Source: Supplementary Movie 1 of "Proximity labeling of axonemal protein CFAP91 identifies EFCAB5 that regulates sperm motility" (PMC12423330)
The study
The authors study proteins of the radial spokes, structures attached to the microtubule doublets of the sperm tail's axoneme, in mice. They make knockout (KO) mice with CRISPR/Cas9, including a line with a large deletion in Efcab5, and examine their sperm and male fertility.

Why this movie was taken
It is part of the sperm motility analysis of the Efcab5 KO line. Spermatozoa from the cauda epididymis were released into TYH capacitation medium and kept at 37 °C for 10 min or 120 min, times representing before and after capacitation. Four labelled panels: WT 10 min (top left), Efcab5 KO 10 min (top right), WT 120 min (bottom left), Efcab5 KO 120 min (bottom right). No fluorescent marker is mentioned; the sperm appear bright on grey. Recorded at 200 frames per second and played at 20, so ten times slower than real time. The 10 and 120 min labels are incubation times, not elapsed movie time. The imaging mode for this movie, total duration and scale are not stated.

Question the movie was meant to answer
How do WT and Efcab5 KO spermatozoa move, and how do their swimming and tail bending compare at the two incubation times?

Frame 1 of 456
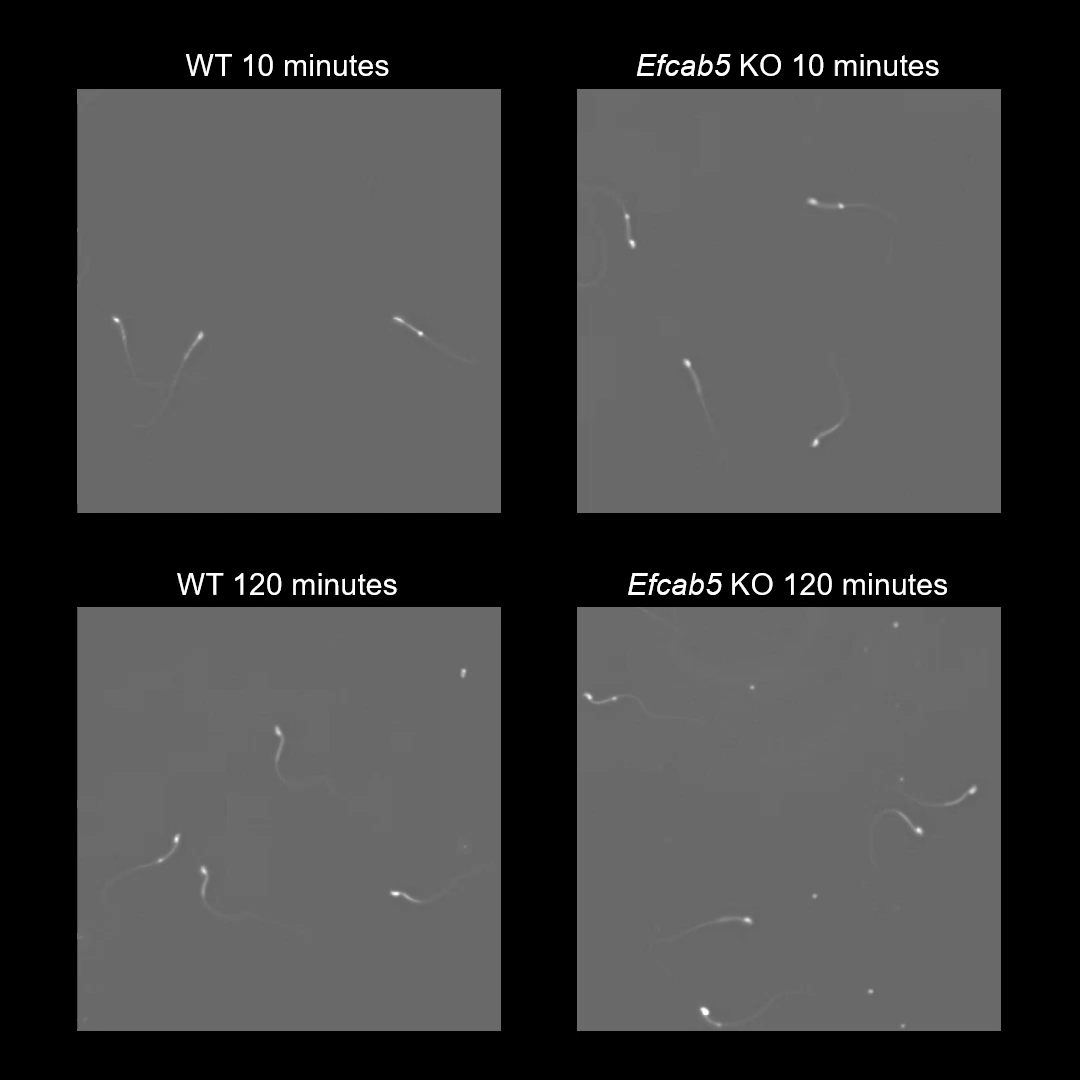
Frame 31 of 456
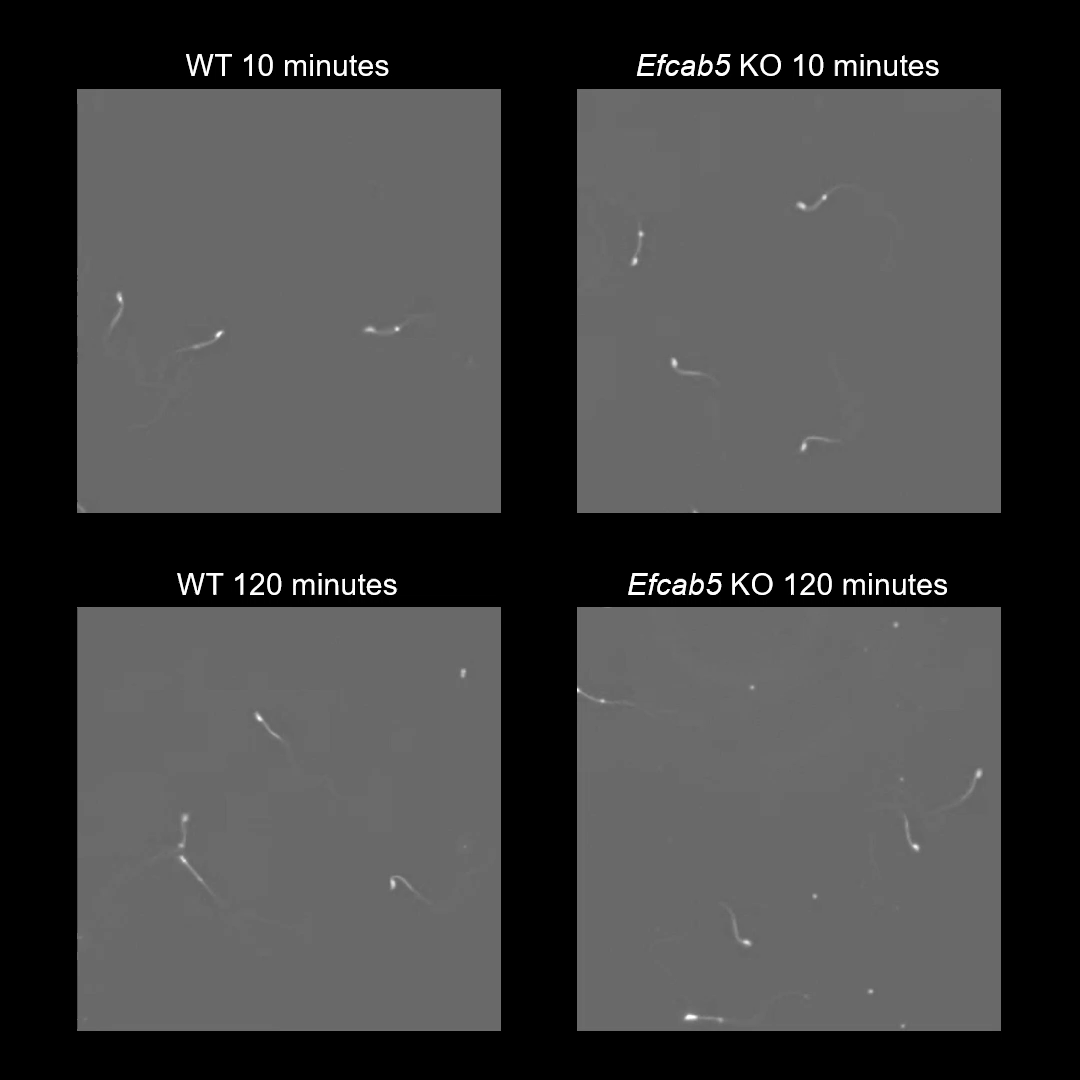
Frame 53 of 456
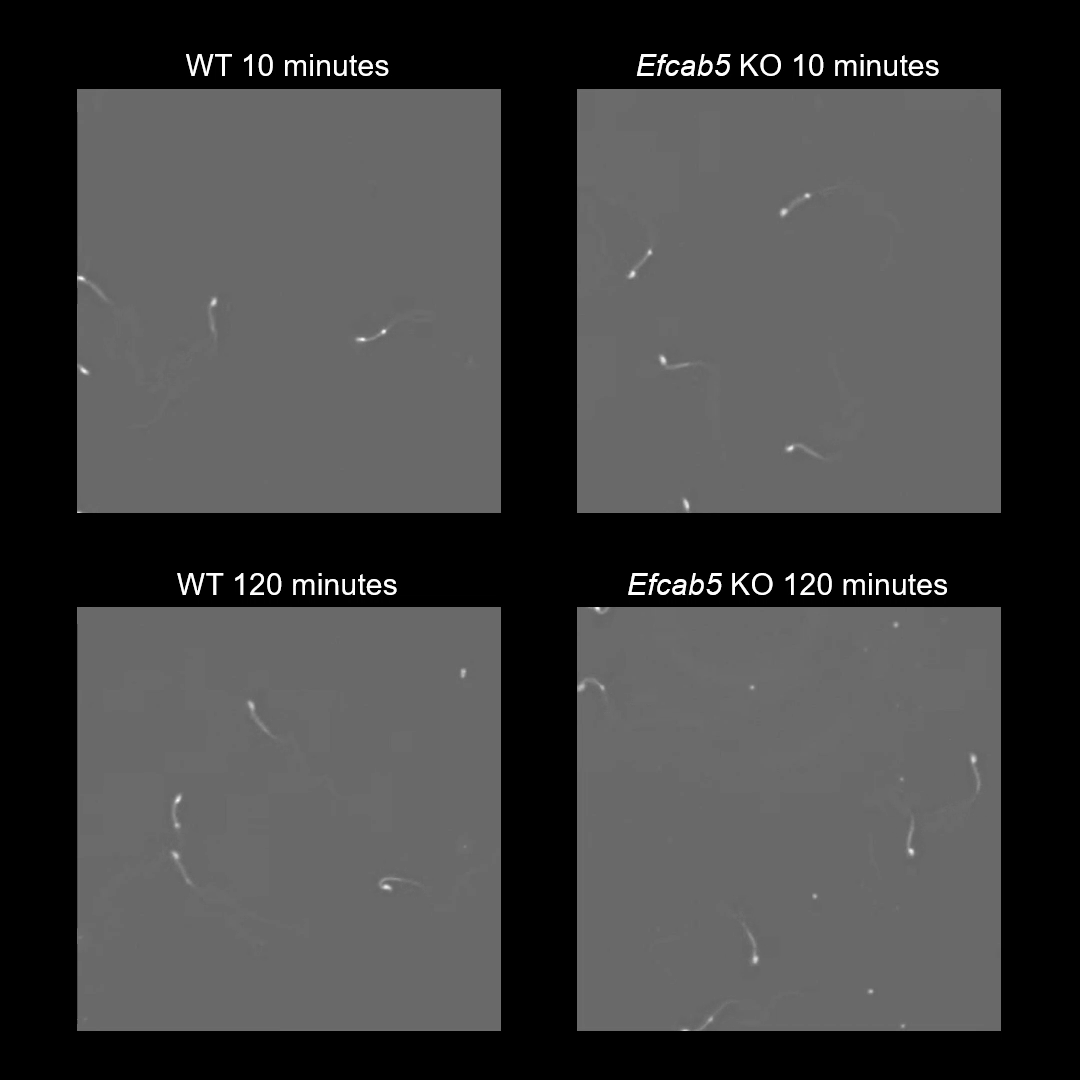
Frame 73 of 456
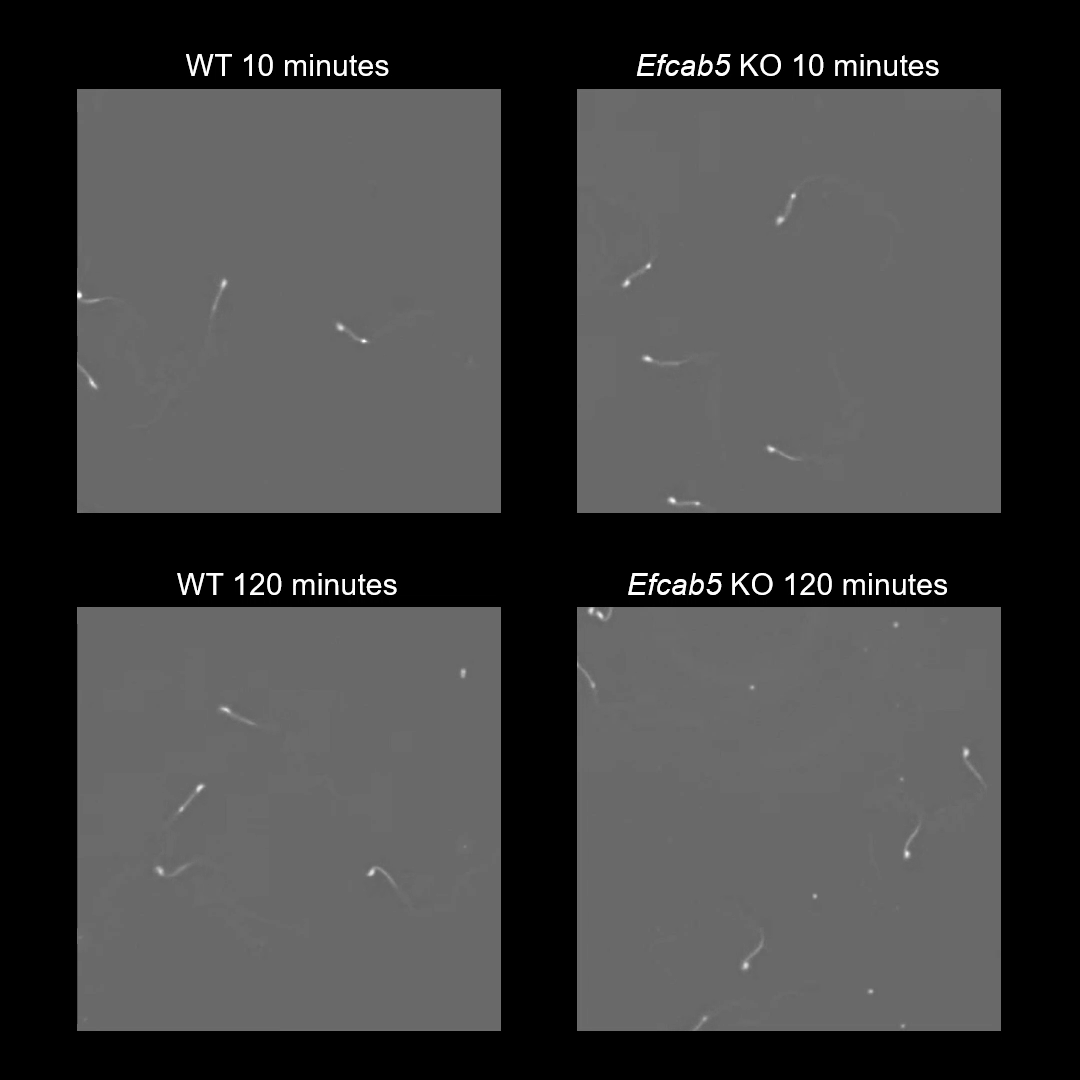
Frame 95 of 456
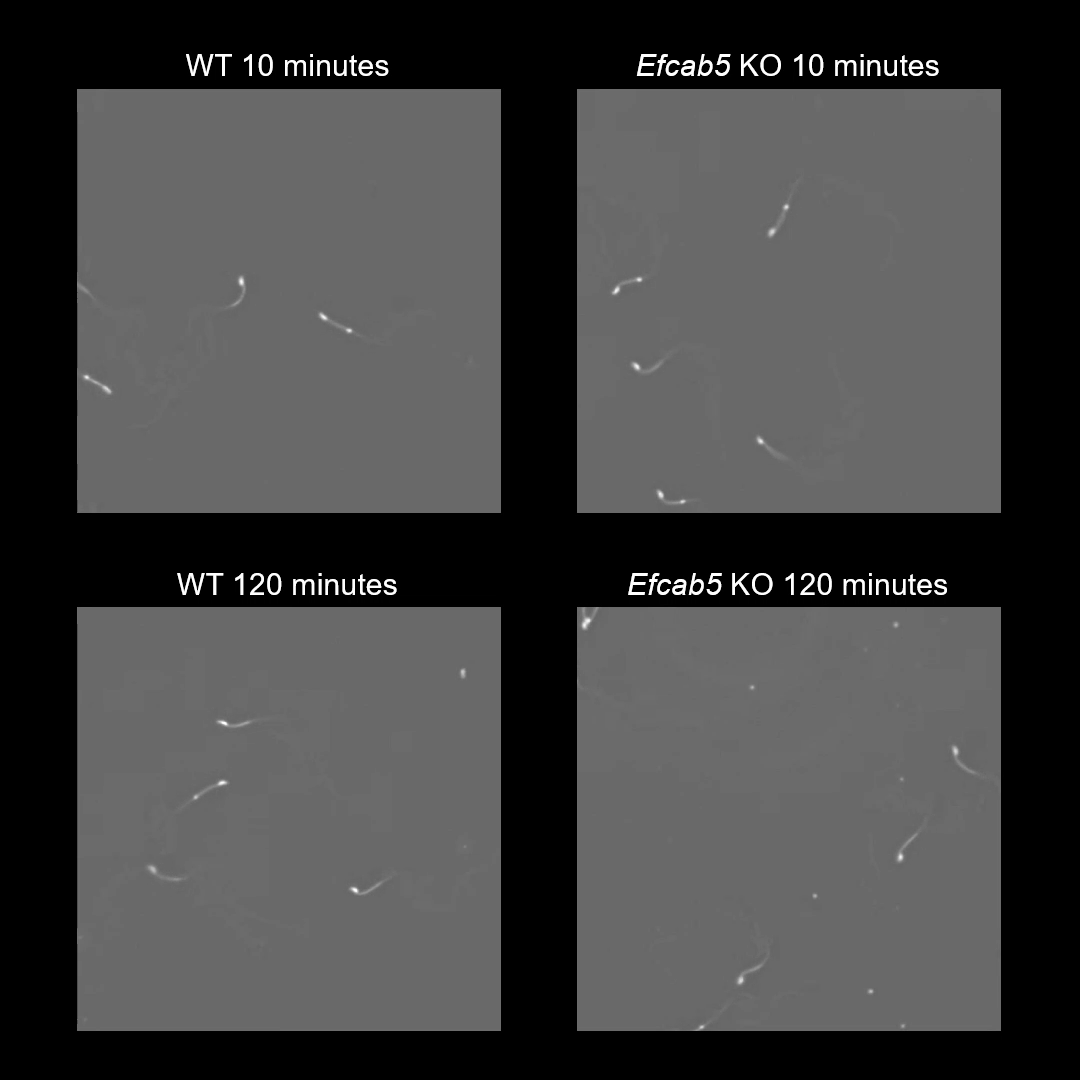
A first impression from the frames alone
KO sperm turn about twice as far per beat after incubation, although they beat more slowly. Seen: at 10 min the KO cells in view throughout sweep about 300-440° in about 1.5 s while rebending at about 20-30 Hz. At 120 min the two side-edge KO cells go about one and a half times round in the same time at about 16-18 Hz. Dividing these gives about 8-12° of turn per beat at 10 min and about 20° at 120 min. Established: capacitation normally increases beat asymmetry. Inference: the KO axoneme still receives and obeys a capacitation signal as a larger net bend bias per beat, even though no long, deep WT-like hook is seen. This changes the reading from 'no hyperactivation' to 'a response expressed as tighter circling'. The upstream calcium/cAMP signalling could be intact and only the long dwell or rolling missing. Cell numbers are very small and the times are separate samples.

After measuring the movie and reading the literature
Mutant sperm turn more per beat after incubation
Mouse sperm lacking Efcab5 swim in flat circles, and the three free cells filmed throughout after two hours turn about twice as far per tail beat as the three filmed throughout after ten minutes, but the visible part of their tail is not more lopsided, so a hidden capacitation response is not shown.

Two things cannot be tested here: whether capacitation causes the change, since there is no non-capacitating control, and what the far tail does, since compression leaves it unreadable. One test came out against the first reader's explanation: the measured one-sided bend does not grow.

The count itself holds. Efcab5 knockout sperm swim in flat circles while wild-type paths zig-zag. Turning keeps one direction in every time window in six of six knockout cells and alternates in five of five wild-type cells. The clip lasts 1.52 s once repeated frames are removed. At 10 min the three knockout cells seen throughout turn 8.6-11.2 degrees per beat at 20-25 Hz; at 120 min the three free ones turn 18.5-20.3 at about 17.5 Hz. Midpiece orientation agrees. Against this, a stalled, looped fourth cell at 120 min turns only 5-7 degrees per beat and was left out, and one of the three beats irregularly and may be nearer 15.

The explanation, a larger net bend per beat, is not supported. The one-sided bend near the head is 22-38 degrees at 10 min and 16-28 at 120 min; tracing a little further along the tail gives 18-39 and 12-26. The deepest bend does not increase. The paper's own 45 cells per time show no change in maximal bend in the knockout (Fig. 7g).

The doubling is a ratio: turn per second is up 1.43-fold and the beat slows to 0.8-fold. My best reading, at about 45%, is that these cells do not alternate sides, so an asymmetry already present at 10 min makes them circle, and slower beating plus differences between cells gives the larger figure. Against my reading, turn rate is higher in three of three cells without overlap, which slowing alone cannot give. Turn per distance does overlap. With one field per time, selection of tight circlers is a serious alternative.

The physics is known. Mouse sperm that do not roll circle, with radius attributed to beat asymmetry, and hyperactivated cells beat more slowly. Bull sperm kept from rolling circle more tightly when hyperactivated. CRIS-null mouse sperm show the rise in one-sided bend that is missing here. What is left as new is this genotype: the paper's text has no match for circling or rolling, and Fig. 7 and Supplementary Figs. 7-8 do not plot it. The useful follow-up is to score rolling and circle radius in many cells, with whole tails, with and without bicarbonate and albumin.

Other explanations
1. A capacitation response that raises net asymmetry (first reader): about 15-20%. For: turn rate up in 3 of 3 cells, path curvature up in 2 of 3. Against: no increase in one-sided bend to about 36 px and a flat alpha-angle in the paper's 45 cells per time (Fig. 7g, P = 0.782). Survives only in the distal tail, in beat timing, or below the resolution of this measure.

2. Sampling alone: about 25%. Tight circlers stay in the field; three cells per time, one chosen field each. Progressive KO sperm fall to roughly 20% at 120 min (Fig. 7e), so a different subset may be filmed. Circle radii overlap: 31-53 px against 18-36 px.

3. Beat-count artefact: under 5% as a full explanation. Head track and midpiece agree; KO120-3 could fall to about 15 deg/beat, still above the 10-min cells.

4. Surface tethering or contact: about 5-10%. Not obvious for the side cells, whose heads go fully round; the third crosses the stalled bottom cell but has a similar value. Closeness to the glass is not known.

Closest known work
Nearest: PMC4354980 (Babcock 2014, opened). Wild-type mouse sperm that do not roll circle; side up sets direction, beat asymmetry is the probable determinant of radius, and hyperactivated sperm beat more slowly. Same: planar circles of one handedness per cell and a slower beat after long incubation. Left as new: the genotype, and a per-beat turn compared at two incubation times.

PMC13187331 (bull sperm 2026, opened): with rolling suppressed in a complex fluid, cells make large circles; caffeine makes the beat highly asymmetric and the circles much smaller; rotation accrues each beat. Same readout; differs in species, fluid and drug.

PMC3854790 (CRIS KO mouse, opened): midpiece held to one side, asymmetry rises further under capacitating conditions, lower VSL. Same: one-sided beat in a mutant. Differs: the bend rises there and not here.

PMC10721216 (LRRC23 truncation, opened): RS3 head/RS2-RS3 bridge mutant; capacitation rescued no motility defect; no match for circling in the passages read.

PMC8387022 (abstract opening only): rolling lets an asymmetric beat swim progressively.

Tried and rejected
Repeated frames removed before timing. No splice or drift seen in the frames viewed; debris stays put. Head tracking repeated with midpiece orientation. Longer tail trace added: usable to about 36 px, sparse at 46 px, not usable at 56 px (0-10 frames per cell), so the distal tail stays unread. WT cannot serve as a per-beat comparison because its turning alternates; the 441 deg heading value for one WT cell is a path artefact, its body turns 29 deg. Head brightness as a rolling signal: varies less in KO (CV 0.04-0.06) than in WT (0.10-0.14), supportive but not proof. Checks failed or were partial and were rerun.

